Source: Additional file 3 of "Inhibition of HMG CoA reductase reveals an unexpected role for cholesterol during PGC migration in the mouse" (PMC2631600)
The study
The authors culture transverse trunk slices, about two somites thick, from embryonic day 9.5 mouse embryos in cholesterol-free medium, with or without statins (drugs that inhibit HMG CoA reductase, needed to make cholesterol and isoprenoids). They test what this pathway does in PGC survival and movement.

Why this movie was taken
It is the untreated control to compare with slices given 10 µM atorvastatin; whether drug carrier was added here is not stated. Embryos are heterozygous for Oct4:ΔPE:GFP, a germ cell marker, so PGCs are bright green; the paper does not explain the faint green of the rest of the slice. Single panel, one confocal optical section (not a projection), one frame every 9 min for 15 h (100 frames), at 37°C. Cells can leave the focal plane. No clock, scale bar or orientation label is printed.

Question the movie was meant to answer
How do PGCs behave in control tissue over the culture period, in position, movement and number?

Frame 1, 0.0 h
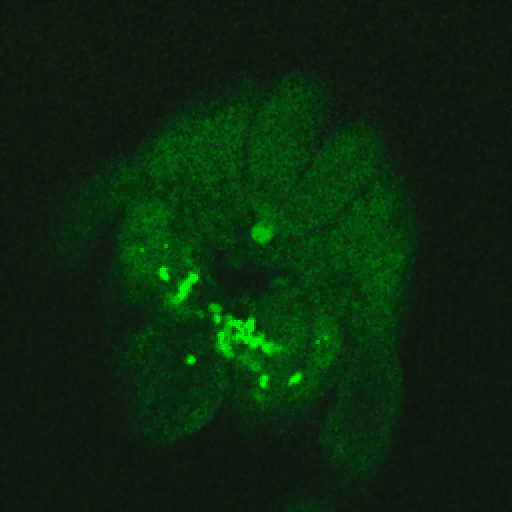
This slice catches mouse PGCs partway through their journey from the hindgut to the genital ridges. In the embryo around E9.5, PGCs leave the gut dorsally, enter the midline mesenchyme and split left and right. Studies elsewhere show that Kit ligand supports their survival and motility [PMC3188585], that SDF1 signalling through CXCR4 helps direct them, and that PGCs left in the midline later die by Bax-dependent apoptosis. HMG CoA reductase supplies cholesterol and the isoprenoids that anchor Rho-family GTPases to membranes, so blocking it could affect survival, movement or both. This control shows what PGCs do with the pathway intact.

Two elongated lobes of tissue converge on one point; they are probably the halves of a neural tube lying open dorsally, with the cleft between them as its lumen, which makes that end dorsal. The round body at their base, larger and dimmer than a PGC, is probably notochord, and the dark space below that is perhaps the dorsal aorta. Most Oct4:ΔPE:GFP-positive PGCs crowd ventral to this space, probably at the dorsal gut and mesentery root. A few remain more ventrally, probably in gut tissue, while others lie toward one lateral flank, suggesting that dispersal has begun, unevenly in this plane. Several PGCs are elongated, consistent with motility, but one frame cannot show it, and touching cells blur together, so the cluster cannot be counted reliably.

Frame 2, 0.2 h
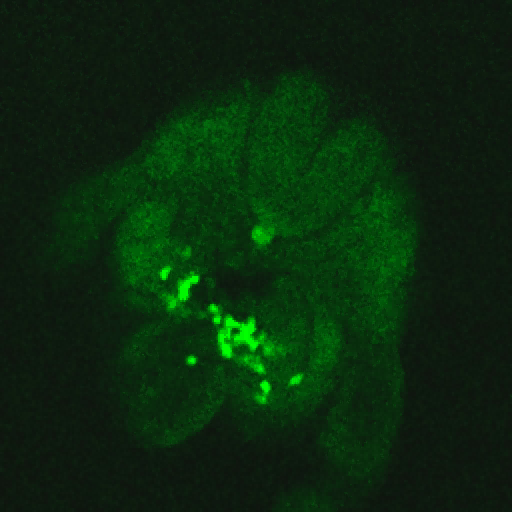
The PGCs are changing shape within a single 9-minute interval, as motile cells do, but have made little net progress. On the flank, the straight rod of signal, one PGC or two in contact, has become bent and thicker at its ventral end, and the small PGC lateral to it has changed its tilt. The probable notochord and dark space barely shift, so whole-slice drift does not easily explain these local changes. Actomyosin-driven protrusion and contraction, which depend on prenylated Rho-family GTPases, are the likely cause. The isolated round PGC in the ventral lobe stays put, so activity differs between cells.

In the midline cluster, outlines change and one end dims, while PGCs nearer the ventral gut brighten. Tissue edges have also sharpened slightly, so cells or the slice may have shifted through the optical section. These changes are not evidence of death, division or altered Oct4 reporter expression.

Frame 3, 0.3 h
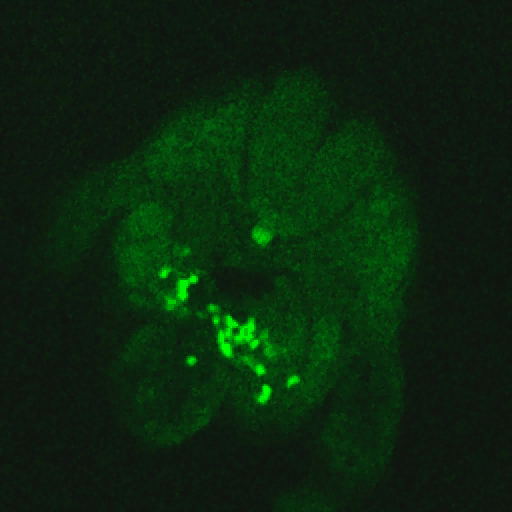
The PGCs keep remodelling their shape and contacts faster than they travel, which suggests local probing more than sustained migration so far. In the ventral gut region, two touching patches of signal have become one continuous curved body. This could be one PGC pulling its front and rear together or two PGCs pressing closer. Its isolated neighbour has bent and shifted by only a fraction of its length. The probable notochord and the round PGC in the ventral lobe stay put, so these changes are probably active cell deformation.

In the midline cluster the signal breaks up slightly, and one PGC at its edge now looks almost separate. Weakening of contact between PGCs would do this, as would a small focal shift. On the flank, the bent rod narrows between its thick body and small dorsal end, making two touching PGCs more plausible, though a protrusion is still possible. Neither the cluster nor the flank group has clearly advanced, and no PGC is clearly lost.

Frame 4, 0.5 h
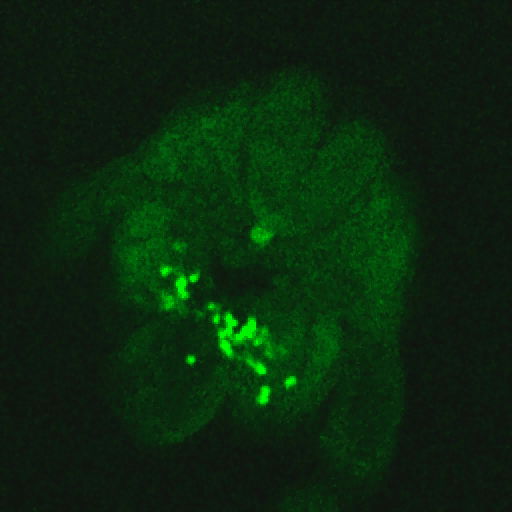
The PGCs are exchanging contacts while staying near their starting positions. On the flank, a dark gap now separates the small dorsal body from its thicker partner, which supports two PGCs letting go of each other over a single cell with a protrusion. A link outside the section remains possible, and the unequal pieces give no good evidence of division. Weakening adhesion and actomyosin contraction could pull such neighbours apart.

In the midline cluster, several patches have merged into one oblique, elongated body, so PGCs there are probably pressing together while the flank pair separates. The PGC that had looked almost detached has dimmed, as has one ventrolateral flank cell; both probably moved partly out of focus. The curved body in the ventral gut has straightened and its neighbour has become more compact, consistent with repeated extension and retraction. The round PGC in the ventral lobe remains nearly still, and no directed advance or clear loss is evident.

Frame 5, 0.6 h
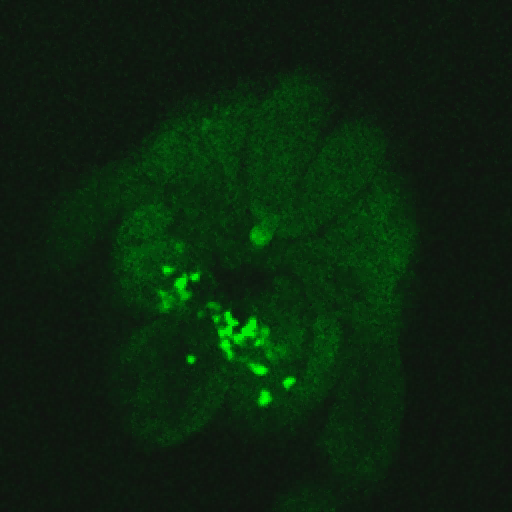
The PGCs are still cycling between extension and contraction without gaining ground. In the ventral gut region, the body that had straightened has shortened into a compact, blunt shape about the size of its neighbour. This makes a single contracting PGC somewhat more likely than two pressed together, although part of it could have left the section. Between it and the midline cluster, an elongated PGC has drawn in its dorsal end and thickened while its ventral end stays almost fixed. That would fit actomyosin pulling in a trailing process, but without forward displacement it is not yet a migratory step.

On the flank, the small dorsal PGC remains separate, so that loss of contact has lasted another interval. Its thicker partner now has a bright dorsal part and a dimmer ventral part, perhaps two PGCs at different depths or one tilting out of focus. The midline cluster largely keeps its arrangement, and the round PGC in the ventral lobe still does not move.

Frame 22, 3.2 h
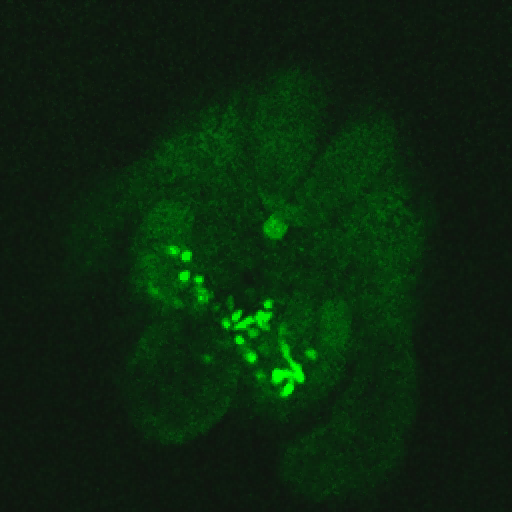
The PGCs have spread out within their original territory with no clear overall advance toward the genital ridges, but one flank PGC has made a real migratory move. Between 0.6 and 2.4 h this outermost bright PGC moved dorsally by about one and a half cell diameters relative to the slice, while its nearest neighbours hardly shifted. The midline cluster has loosened into more distinct cells, and the flank group into mostly round, separate ones, extending the loss of contact seen earlier. Reduced PGC adhesion and local motility probably contribute, though tissue growth or a focal change could also open these gaps. The probable notochord and the round ventral-lobe PGC both shifted sideways by over a cell diameter, so part of the apparent displacement elsewhere is slice drift.

PGCs in the ventral gut do the opposite. More are now in plane, and in the last half hour several have joined, with a thin strand reaching dorsally from them. A rounder PGC dorsal to the group probably stretched into it, though a chain of cells is possible. New arrivals or focal change could explain the extra cells; no division is seen.

The probable aortic space has largely closed, perhaps as the unperfused vessel collapses. The ventral-lobe PGC dims, which alone does not show death.

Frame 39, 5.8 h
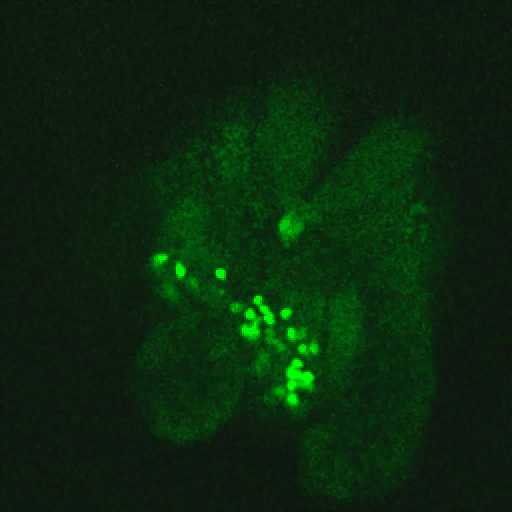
The PGCs keep making and breaking contacts, and they now form a loose trail from the ventral gut to the midline mesenchyme, as expected if some are leaving the gut dorsally. The thin strand from the ventral gut group came apart within about 20 minutes into a row of separate bodies, which favours a chain of PGCs over a single retracted process. The group later sent a curved arm dorsally that met or nearly met the midline cluster at about 4.8 h; the arm had broken up by 5.3 h, leaving a compact ventral group and several mostly round PGCs between it and the midline.

The flank PGCs made the largest moves. From about 3.6 h they linked end to end, then parted in opposite directions: the medial one let go at about 4.7 h and shifted slightly medially, while the two outer ones moved laterally by about two to three cell diameters relative to the tissue, against the slice's drift. These two thinned at their junction and separated in the last half hour, probably by contracting as adhesion failed. Opposite displacements are hard to explain by drift, so active migration is likely, though the chain makes identities uncertain and lateral tissue is leaving focus.

The ventral-lobe PGC is not visible now, but a faint spot flickered near its site just before, so defocus is likelier than death.

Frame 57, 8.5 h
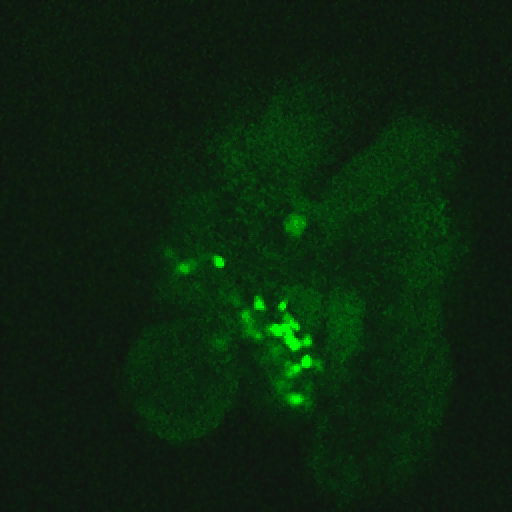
The PGCs are regrouping between the gut and midline mesenchyme, but their dorsal front has not advanced. This weakens my reading of the trail as steady dorsal exit; changing contacts within the same territory explain it as well. The compact ventral gut group has opened into a touching pair and a more ventral PGC, while PGCs dorsal to them now form a connected oblique chain.

In the last half hour, a PGC dorsal to the chain trailed a thin strand toward it. The strand then broke, leaving a small rounded body dorsally and signal joined to the chain. Probably either two PGCs pulled apart or one shifted most of its body along the strand.

On the flank, the most medial PGC held out a thin dorsolateral process through much of 6.7 to 8.2 h and moved slightly in the same direction relative to the probable notochord, the polarised behaviour of a migrating cell. Its lateral neighbours have dimmed. Fewer bright PGCs are in plane, but the probable notochord has dimmed and the neural tissue has blurred, so focal change or bleaching could explain this without death.

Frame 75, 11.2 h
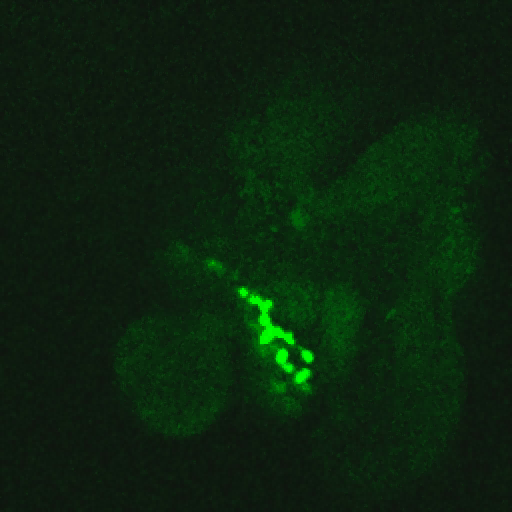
The PGCs have drawn together into a branching chain reaching from the ventral gut through the midline mesenchyme toward the flank where PGCs already lay. Two PGCs built its outer tip: a dim one brightened against its neighbour at about 9.9 h, the pair stretched, and its leading end lay one to two cell diameters farther dorsolateral by 10.5 h than the brighter PGC had at 9.1 h. That outpaces the slice's small drift, so part of it is probably migration. This revives gut exit and one-sided dispersal as a reading, but the tip barely advanced in the last 40 minutes. The most ventral bright gut PGC faded in place between 8.6 and about 9.5 h rather than withdrawing, so its loss does not show cells leaving the gut.

Contacts still turn over within the chain. Over those last 40 minutes the two tip cells joined the main body as a gap closed. Ventrally, a stout segment came away from the chain, and a two-lobed body thinned and split into two rounded parts, more likely touching PGCs letting go than a division, though division is possible. PGC adhesion and contraction probably drive both.

The medial flank PGC edged farther dorsally, then faded within about half an hour near 9.5 h. The probable notochord has dimmed too, so defocus is likelier than death.

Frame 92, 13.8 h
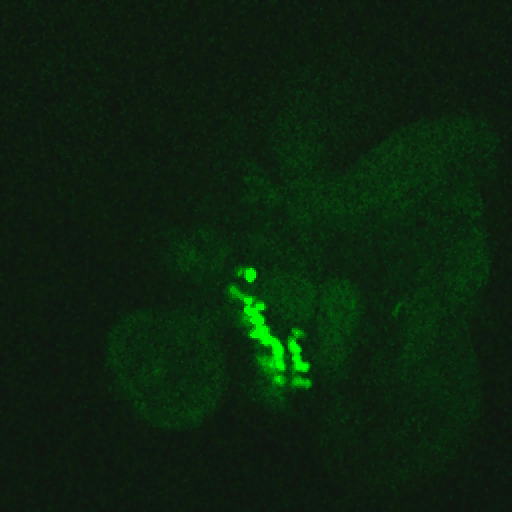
The PGCs have reorganised from one branching chain into two neighbouring files, while the two PGCs that tipped the chain have left it and climbed dorsally. A gap opened behind them by about 11.8 h. The brighter one stayed level until about 12.3 h, then moved dorsally by about two cell diameters relative to the tissue, roughly half of that in the last 40 minutes, with its dimmer partner beside it. Gut tissue and the PGCs next behind shifted much less, so these cells have probably migrated for about 1.5 h. The long file's present tip is a different, dimmer PGC that came into view after they left, so its position says little about lateral dispersal.

Over the last 40 minutes, a side PGC joined the long file, let go, then connected with round PGCs in the shorter file. Meanwhile, gaps closed within the long file, leaving it nearly continuous. PGCs therefore exchange partners, probably by changing adhesion and cortical contraction, rather than moving as a fixed chain.

The probable notochord and dim flank PGCs are no longer distinct, most likely through defocus or bleaching. Bright PGCs remain plentiful, with no visible fragmentation or clear loss, but merged cells prevent a reliable count.

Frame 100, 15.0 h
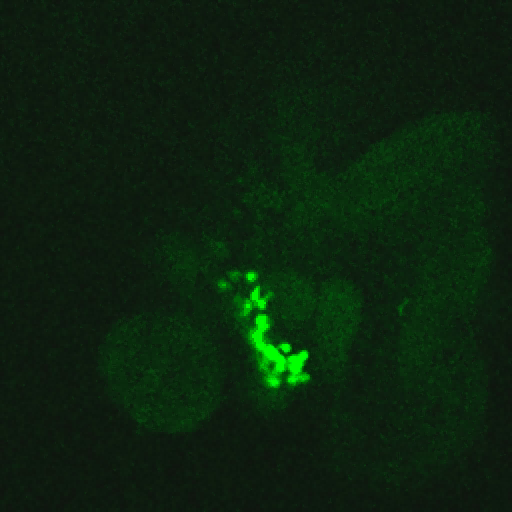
The PGCs are still exchanging partners at the end of culture, but the dorsal advance has stopped. The bright dorsal PGC that climbed until 13.8 h has hardly moved since, so its migration lasted about 1.5 h and did not continue toward the ridge. The long file has broken up laterally: its tip cell rounded up and separated, and the PGCs behind it, after bunching together, opened into a branched group detached from the rest. Ventrally, a gap in the file opened and then closed within about half an hour.

In the shorter file, the dorsal end separated as a small round body toward the long file while a lateral PGC joined the remainder. Changing adhesion and cortical contraction probably underlie both, though movement through the section could contribute. The small bodies could also be fragments, but no progressive breakdown is visible.

Over 15 h, these control PGCs keep their reporter and their motility. Individual cells moved one to three cell diameters in bouts of one to a few hours, yet the population redistributes mainly between gut, midline and one flank. Bright PGCs remain plentiful without clear death, but survival cannot be counted from one plane.

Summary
Mouse PGCs leave the hindgut around E9.5 and move through midline mesenchyme toward the genital ridges. Studies elsewhere show that Kit ligand supports their survival and motility [PMC3188585], and that SDF1–CXCR4 signalling helps direct them. HMG CoA reductase supplies the cholesterol and isoprenoids that probably help support their adhesion and contractility.

During the first 0.6 h, PGCs repeatedly extended, shortened and exchanged contacts with little displacement. By 3.2 h the midline cluster had loosened, one flank PGC had moved dorsally, and PGCs in the ventral gut had joined. By 5.8 h flank PGCs had linked and then parted in opposite directions, and a loose trail ran from gut to midline. PGCs regrouped by 8.5 h without dorsal advance and formed a branching chain by 11.2 h. The chain's two tip cells then let go, and the brighter one climbed about two cell diameters dorsally between 12.3 and 13.8 h before stalling, while the rest formed two files. By 15.0 h the long file had broken up laterally while ventral PGCs remained crowded together. Reporter-positive PGCs thus stayed active throughout, with bouts of individual migration inside a population that mainly rearranged around the gut and midline.

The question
The movie answers this partly. Control PGCs remain motile: they change shape and partners throughout, and some travel one to three cell diameters relative to the tissue in bouts of one to a few hours (0.6–2.4, 3.6–5.8 and 12.3–13.8 h), one behind a thin leading process (6.7–8.2 h). No bout was seen to reach the ridges, and at 15.0 h the bright PGCs still lie mainly near the gut and midline. Slice drift of up to about three cell diameters, mostly sideways, means that a fixed line through the slice cannot follow one cell.

Number cannot be counted, because contact, defocus and drift hide cells, and the separate flank PGCs of 3.2 h are no longer distinct. Bright PGC area at the end is still roughly four-fifths of its starting value, without clear death or division. In the paper's atorvastatin movie it falls to about a tenth and PGCs break into small specks from about 7 h, a breakdown not seen here. Both slices also dim and lose focus, and this is one slice each.

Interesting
1. PGCs swap partners within chains and files (11.2–15.0 h), and cells leave a chain to migrate (11.8–13.8 h). Adhesion may let them regroup without travelling as a fixed collective; migrating mouse PGCs do carry E-cadherin [PMC3188585]. I am fairly confident that contacts change in this plane, less so of the cause. Membrane-labelled mosaic PGCs imaged in 3D, with E-cadherin or myosin perturbed, would test it.

2. Bright PGCs extend toward only one flank. Dispersal may be truly asymmetric, through uneven cues or tissue access, but an oblique section is equally plausible. My confidence is low. Full-depth imaging of many slices, flipped in the dish and stained for SDF1 and Kit ligand, would separate these.

3. The isolated round PGC in the ventral lobe barely moves over the first 0.6 h, is dim at 3.2 h and is not visible at 5.8 h. It may lack motility or survival cues, but could also be a non-PGC bright cell, and defocus explains its disappearance well. My confidence is low. Z-stacks with a live caspase reporter, a germ cell marker and Bax-null slices would test this.

